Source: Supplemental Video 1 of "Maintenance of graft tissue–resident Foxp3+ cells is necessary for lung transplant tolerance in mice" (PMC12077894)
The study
The authors transplant BALB/c mouse lungs into C57BL/6 (B6) mice given costimulatory blockade, which makes the graft tolerated, and study the Foxp3+ (regulatory) T cells in it. Moving the graft at least 30 days later into a second, non-immunosuppressed B6 mouse lets them tell cells already in the graft from newly arriving ones.

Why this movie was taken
To observe newly arriving Foxp3+ cells in the living graft. First recipient: B6 CD11c-EYFP; second: B6 Foxp3-GFP. Intravital two-photon imaging was done 3 days after retransplantation. Displayed colours: green, CD11c+ antigen-presenting cells, whose clusters mark bronchus-associated lymphoid tissue (BALT); blue, Foxp3+ cells from the second recipient; red, rhodamine-dextran in vessels. Single 3D view; z-steps 2 µm. Scale bar 20 µm. Circles are the authors' annotations. The clock reads 0:16:00.992 on both the first and last usable frames, so read it on each frame; the frame interval is not stated.

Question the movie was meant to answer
Where are the newly arrived Foxp3+ cells relative to the CD11c+ cells, and how do they behave over time?

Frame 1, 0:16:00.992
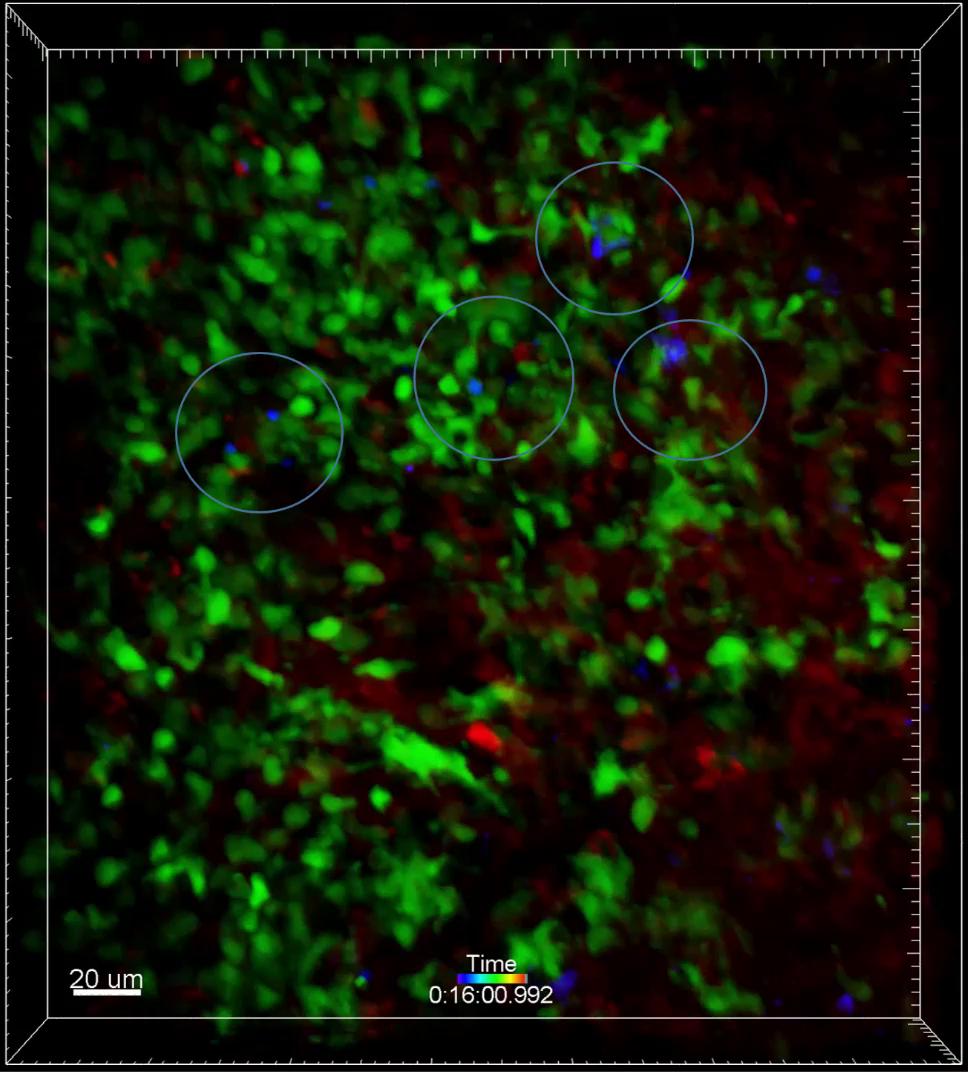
This is a tolerated lung graft whose bronchus-associated lymphoid tissue was populated by the first recipient and is now being entered by regulatory T cells from the second. In such tissue, CD11c+ cells, mostly dendritic cells and some macrophages, display antigen to passing lymphocytes. Because both recipients are B6, CD11c+ cells from the first could present donor BALB/c peptides on MHC that the second recipient's T cells recognise. Foxp3+ cells are known from other work to restrain dendritic cells through contact, for instance via CTLA-4. The experiment asks whether the newcomers reach these cells and linger or keep searching.

Three days after retransplantation, CD11c+ cells still pack the graft, many rounded and some with processes, as expected of a BALT cluster. Foxp3+ cells are already present but sparse. Several lie among the CD11c+ cells, and in the uppermost circle Foxp3 signal curves around part of a CD11c+ cell, suggesting contact, though overlap in depth could mimic it. Others sit outside the circles, including where CD11c+ cells thin out. Dextran is mostly a diffuse haze with few sharp vessel outlines, so entry routes are unclear. One frame establishes arrival, but not motility or contact duration.

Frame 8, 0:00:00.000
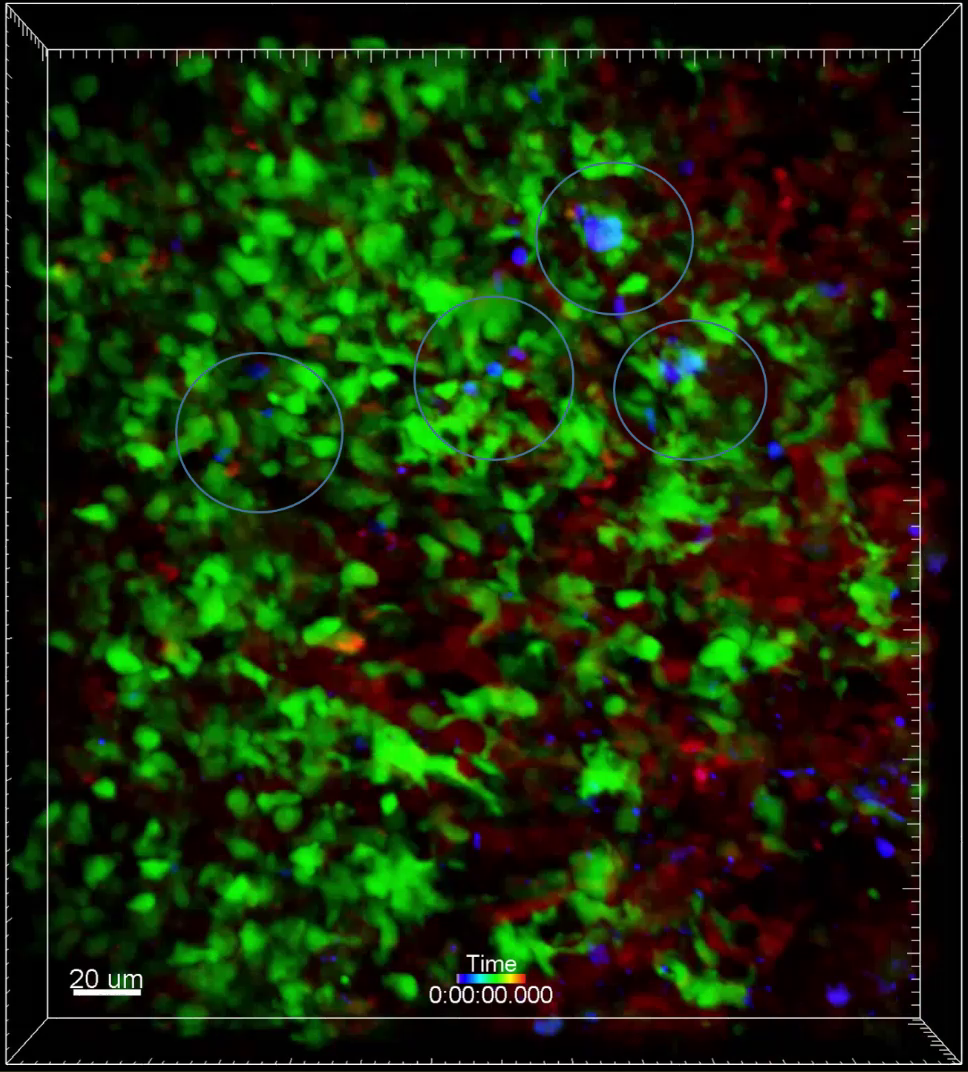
The clock has gone back to zero, so this is the start of the recording and the earlier note described its end, about 16 minutes later. At the start, Foxp3+ cells already form compact groups against CD11c+ cells in the uppermost circle and the one below it, with the two signals partly merging. That fits close contact, although GFP and EYFP overlap spectrally and depth can also blend them. Foxp3 signal occupies nearly the same two sites at the end, while the large elongated CD11c+ cell stays in place. Newcomers therefore probably dwell at particular antigen-presenting cells, perhaps held by antigen recognition and adhesion, but replacement by other Foxp3+ cells is not excluded.

Small Foxp3+ cells in the central circle and just outside the uppermost one differ in number or position between the two times, as searching cells would. CD11c signal is about 40% dimmer at the end, so weaker signal alone does not mean Foxp3+ cells left. The uppermost group loses about two-thirds, more than the field, so part of it probably thinned, left or moved in depth. Lower in the graft, dozens of Foxp3-channel specks, smaller than T cells, are mostly gone by the end; they may be cell fragments or autofluorescence.

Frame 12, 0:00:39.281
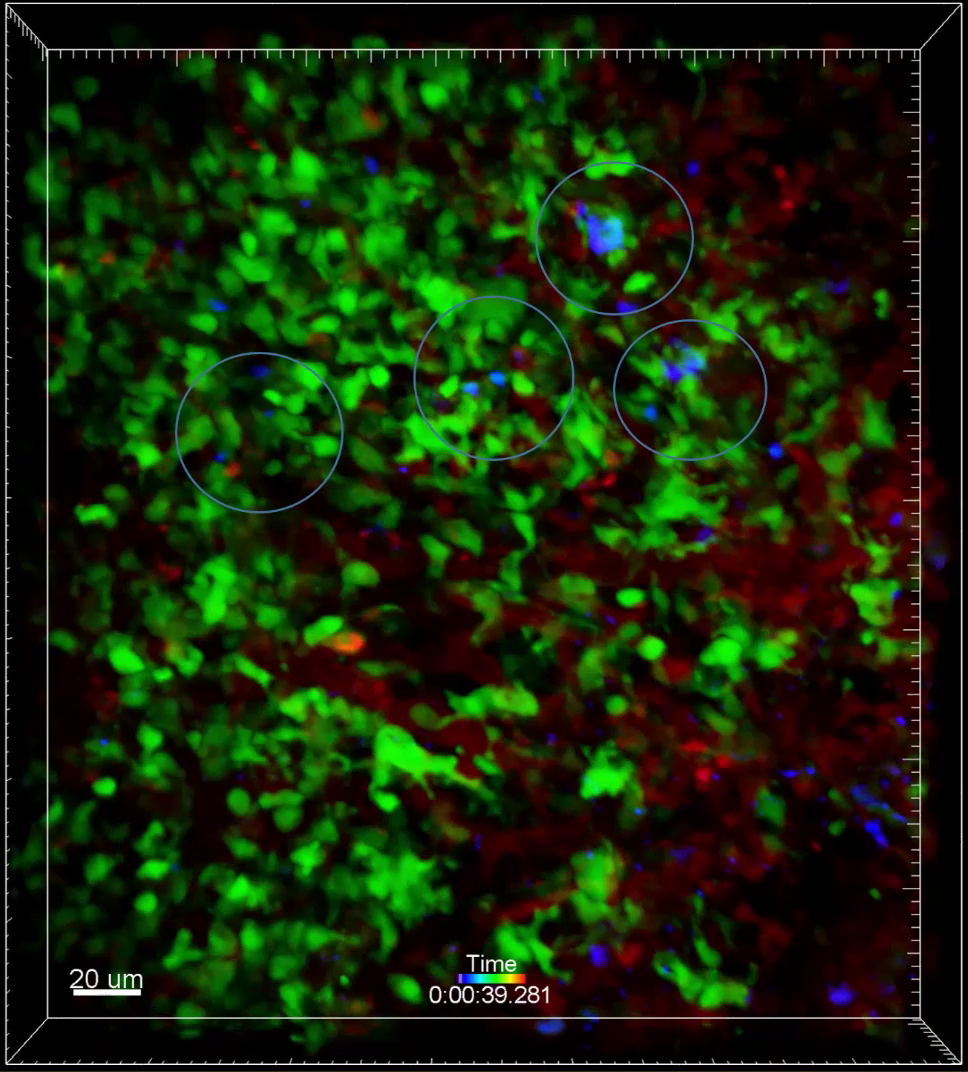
Foxp3+ cells are already showing different behaviours within 39 seconds: some hold their places against CD11c+ cells, while others crawl or come and go. The compact groups in the uppermost circle and the one below it remain in place, as do two small Foxp3+ cells among CD11c+ cells in the central circle, one shifting only slightly. This supports dwelling at antigen-presenting cells, though the time is too short to prove stable contact.

One newcomer shows what an unrestrained cell can do. Where CD11c+ cells are sparse, a Foxp3+ cell sits still for 20 seconds, then stretches and advances about 5 µm in the next 20, roughly 16 µm/min, close to the 12–15 µm/min of T cells scanning lymph nodes (PMC6743022). Below the lower group, an elongated Foxp3+ cell becomes rounder without travelling far, suggesting cytoskeletal remodelling or a turn in depth. The Foxp3+ cell just outside the uppermost circle disappears by the next time point, about 20 seconds later, and another appears above the leftmost circle, probably by movement through the imaged depth or passage in blood. CD11c+ cells barely move, providing a nearly stationary scaffold.

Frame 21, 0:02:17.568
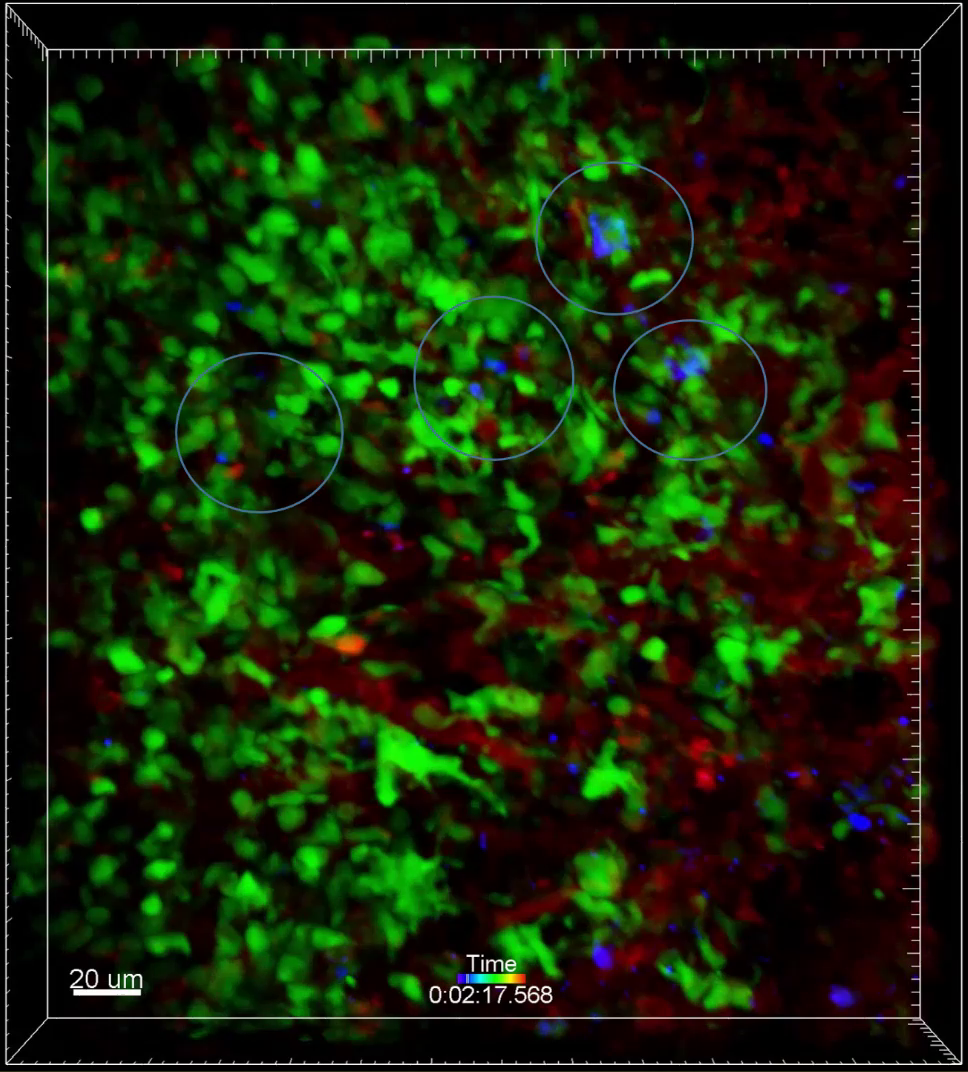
The newcomers' behaviours now separate more clearly: over 98 seconds some Foxp3+ cells stay engaged with CD11c+ cells, others crawl slowly nearby, and one sprints and then stops. In the uppermost circle the Foxp3 group holds its site, and its signal opens around a CD11c+ centre, as if one or more Foxp3+ cells were spread around an antigen-presenting cell. A small projection or neighbouring cell at its edge is lost only by the last time point. The group in the circle below also persists, strengthening the case for dwelling.

In the central circle, the paired Foxp3+ cells remain among CD11c+ cells, but one shifts about 4 µm. A Foxp3+ cell just outside the lower circle moves about 5 µm toward it, and another above the leftmost circle moves similarly. That is roughly 3 µm/min, so adhesion or antigen signals may be restraining them. The tissue allows faster travel: lower in the graft the cell that had started to move covers about 10 µm in 40 seconds, rounds up beside two small, dim CD11c+ bodies, then backs off by about 3 µm. This is the stop-and-go pattern that antigen-specific Foxp3+ cells show around dendritic cells in lymph node slices (PMC3767606). CD11c+ cells mostly stay put, so tissue drift does not explain these moves.

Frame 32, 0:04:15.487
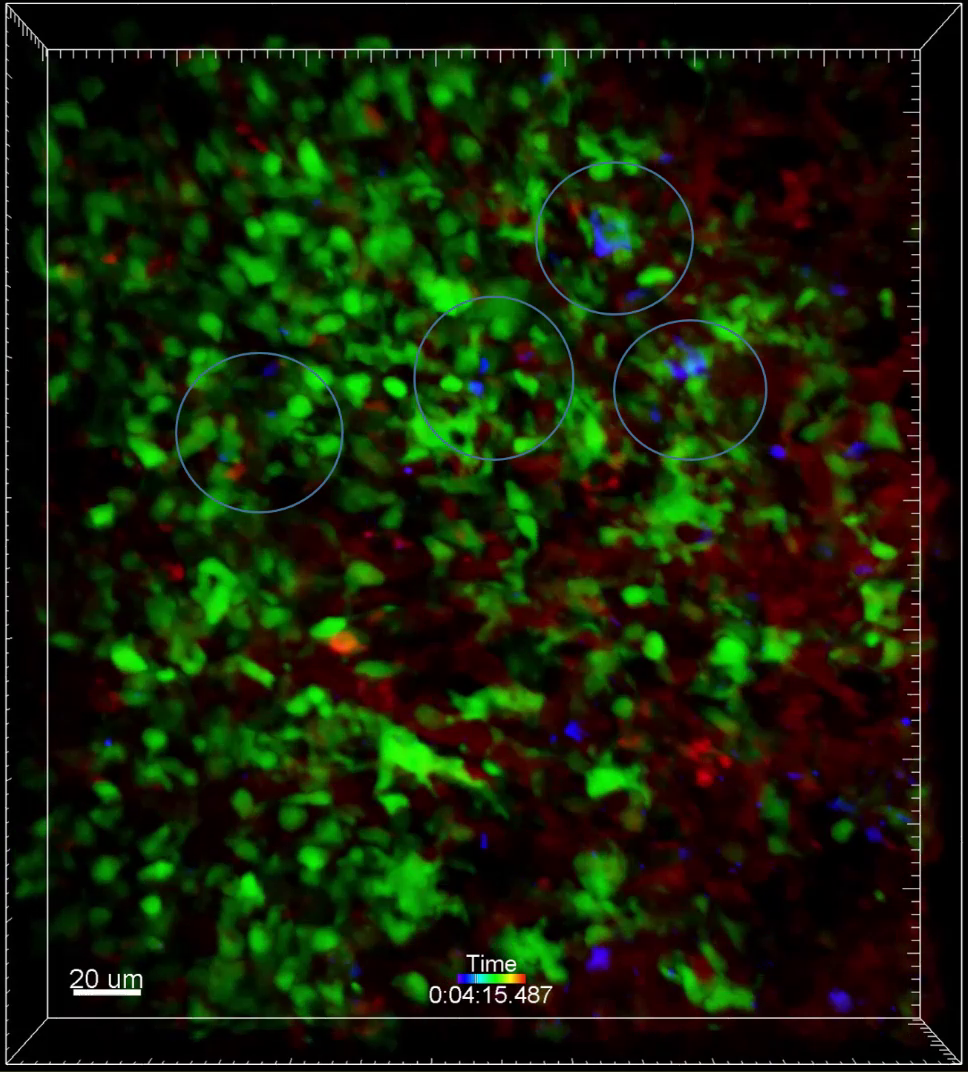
Foxp3+ cells are holding their sites at the two main groups while others probe nearby tissue. The groups in the uppermost circle and the one below it have now stayed beside CD11c+ cells for over four minutes, longer than a brief touch, so adhesion or antigen recognition probably retains them. The uppermost group is not static: its Foxp3 area shrinks by about a third in two minutes and becomes an open frame around the CD11c+ centre. The field dims far less, so cells there probably thinned, left or shifted in depth. In the central circle, one of the paired cells shifts about 3 µm toward its partner, showing some movement among CD11c+ cells.

Lower in the graft, Foxp3+ signal near a branched CD11c+ cell grows from small spots into an elongated, lobed form, then a compact one, drifting only about 6 µm. One cell probably entered the imaged depth and remodelled its cytoskeleton, though two adjoining cells are possible. The cell outside the lower circle now moves about 5 µm away, so its earlier approach was not sustained recruitment. Two other Foxp3+ cells hardly move where CD11c+ cells are sparse, so stopping alone does not prove antigen-presenting cell engagement.

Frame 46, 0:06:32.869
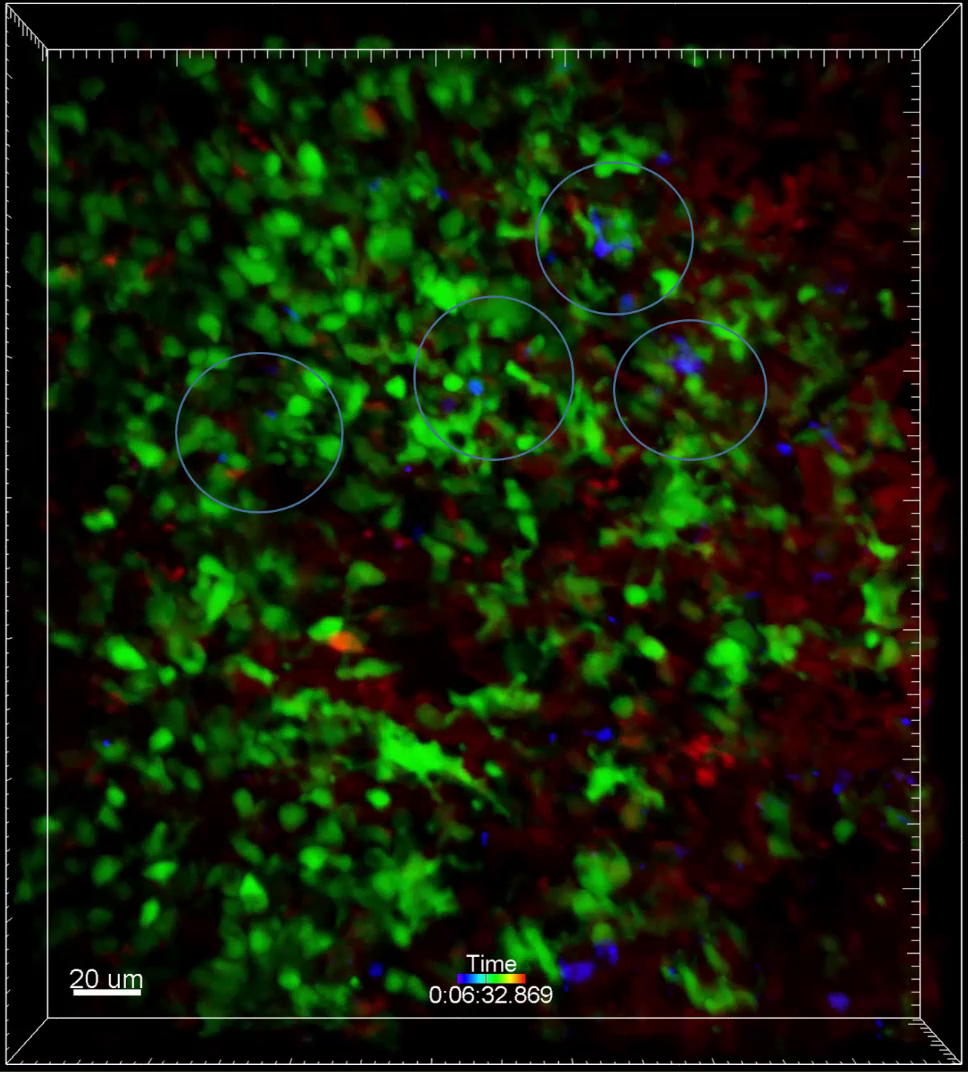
Foxp3+ cells keep their long engagements at the two main sites while loosely held cells around them rearrange. Both groups now border CD11c+ cells after more than six minutes. In the uppermost circle the group tightens along one side of its CD11c+ partner, which suggests an adhesive contact being remodelled rather than released. Below this group, another Foxp3+ signal strengthens near a CD11c+ cell that changes from elongated to rounder, so the antigen-presenting scaffold is not entirely passive. In the central circle the moving cell of the pair closes onto its stationary partner: they touch by 4:35, overlap by 5:14, and from 5:34 only the stationary one can be told apart. The mover probably slipped behind its partner or left in depth after a brief contact between two Foxp3+ cells.

Lower in the graft, a Foxp3+ cell moves about 9 µm (roughly 4 µm/min), first pausing and spreading, then advancing. Near the lower edge, a compact Foxp3+ signal lengthens to about 16 µm and becomes lobed: either one cell polarising to crawl, or a second arriving. A nearby Foxp3+ cell stays still, which argues against tissue drift.

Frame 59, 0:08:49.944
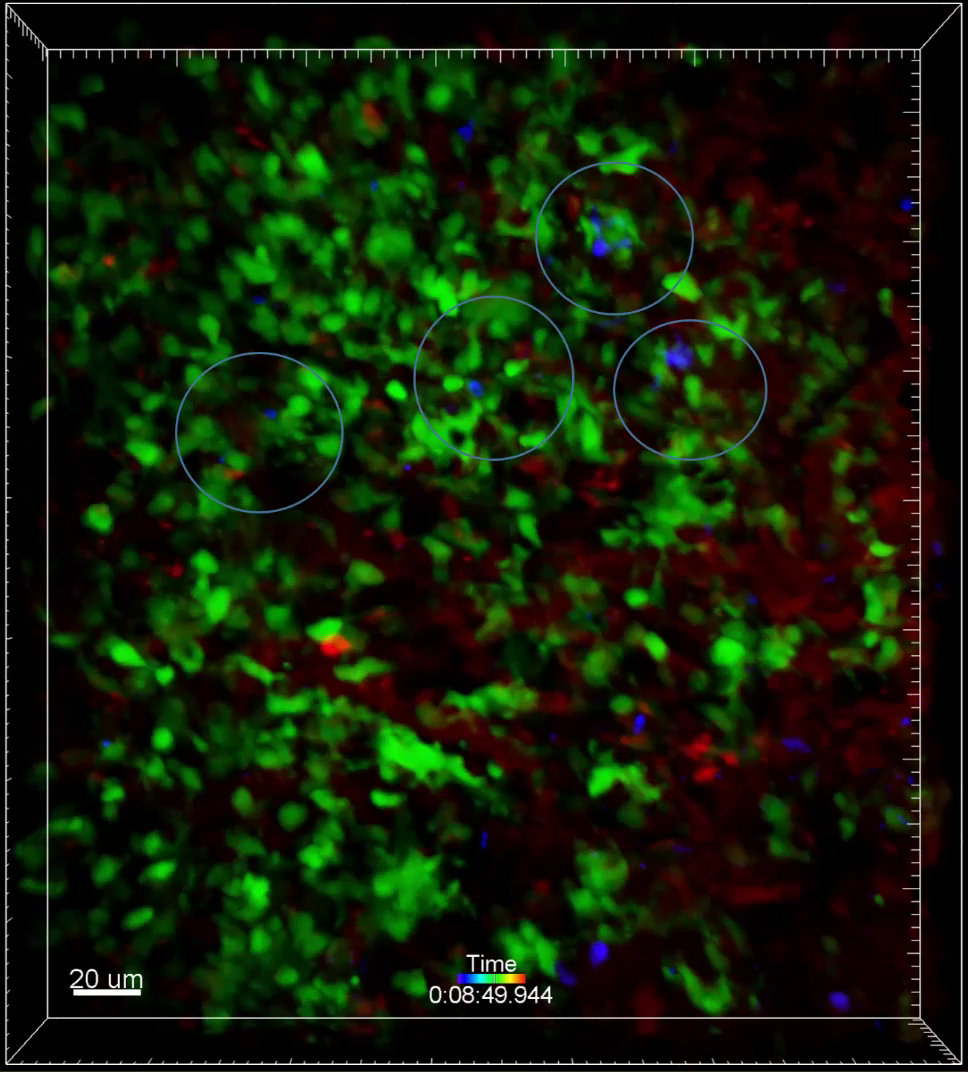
Foxp3+ cells still occupy the two main sites near nine minutes, but the lower group changes neighbours. In the circle below the uppermost one, the group gathers from a ragged outline into a rounder form and slides about 3 µm. It touches the CD11c+ cell beneath it until about 7:30, then pulls away, leaving a gap of 2–3 µm, while staying against another CD11c+ cell on its flank. Retention here is therefore not locked to one partner; the site, or several partners in turn, may hold these cells. The uppermost group keeps its CD11c+ centre, and the single Foxp3+ cell in the central circle holds its place.

Elsewhere newcomers crawl. The Foxp3+ cell near the branched CD11c+ cell pauses, stretches thin and then travels about 10 µm in all, ending beside a rounder CD11c+ cell. Where CD11c+ cells are sparse, an elongated Foxp3+ cell covers about 18 µm in two minutes, roughly 9 µm/min. Both look like polarised crawling rather than transport in blood. Near the lower edge, the lobed signal separates into two bodies before one weakens, suggesting two adjoining cells. Outside the circles, some Foxp3+ cells vanish and one appears among upper CD11c+ cells, consistent with migration through depth.

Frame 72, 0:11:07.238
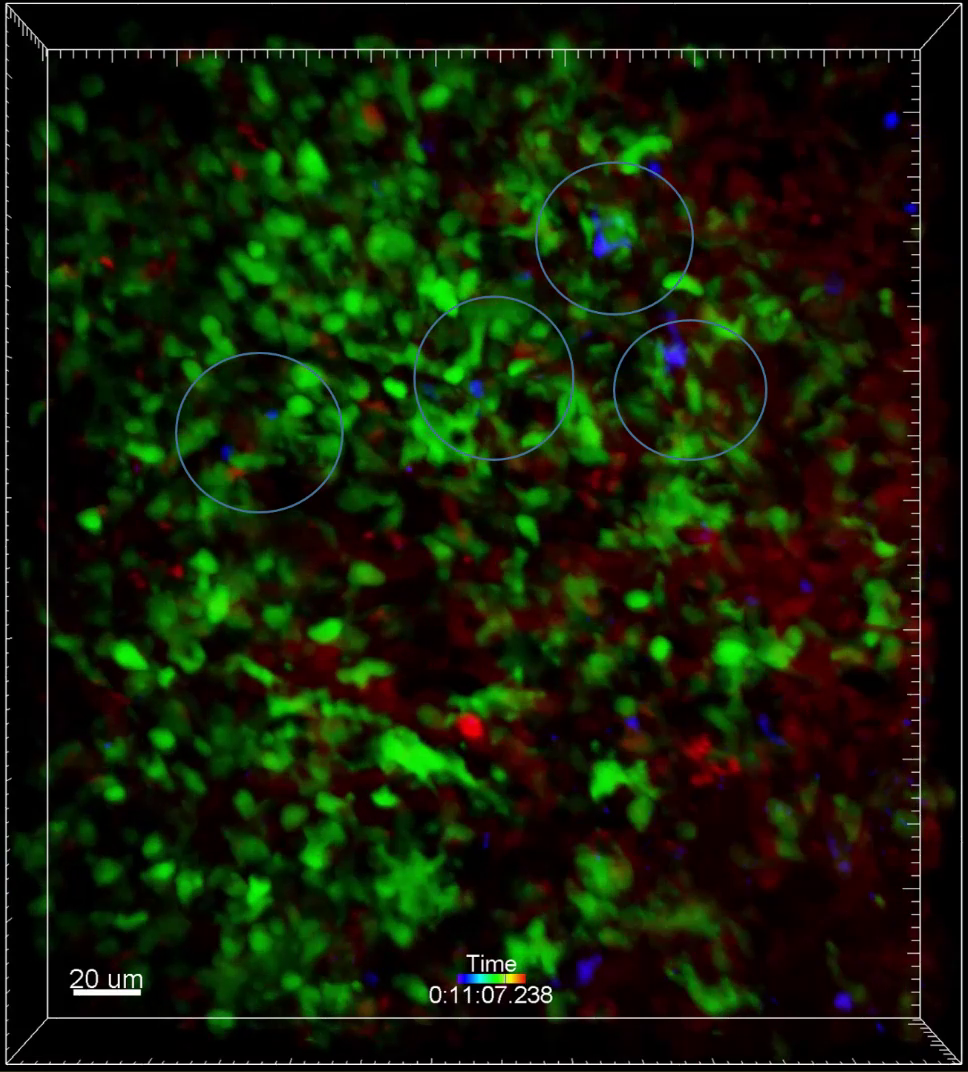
Foxp3+ cells still hold the main sites past eleven minutes, and a loose cell now shows a prolonged encounter of its own. In the uppermost circle the group still lies along its CD11c+ partner. In the circle below, the group barely moves but gains a Foxp3+ extension at its outer edge, and a small Foxp3+ cell climbs about 5 µm along the flanking CD11c+ cell and merges with the group, so newcomers may gather there. Single cells in the central and leftmost circles also hold position.

The crawling cell stays beside the rounder CD11c+ cell for over 90 seconds, then shrinks and slides a few micrometres to its underside, still close enough to touch it. That looks like scanning of a partner's surface rather than arrest or release. Where CD11c+ cells are sparse, the elongated Foxp3+ cell pauses, reorients and crawls about 8 µm. Near the lower edge a thin Foxp3+ strand rejoins the two bodies before one compact body moves off about 7 µm, so a single stretched cell is again possible.

A bright dextran-labelled body appears to jump about 45 µm within 20 seconds, then stays put. That is too fast for crawling, so blood flow probably carried it, unless these are two bodies.

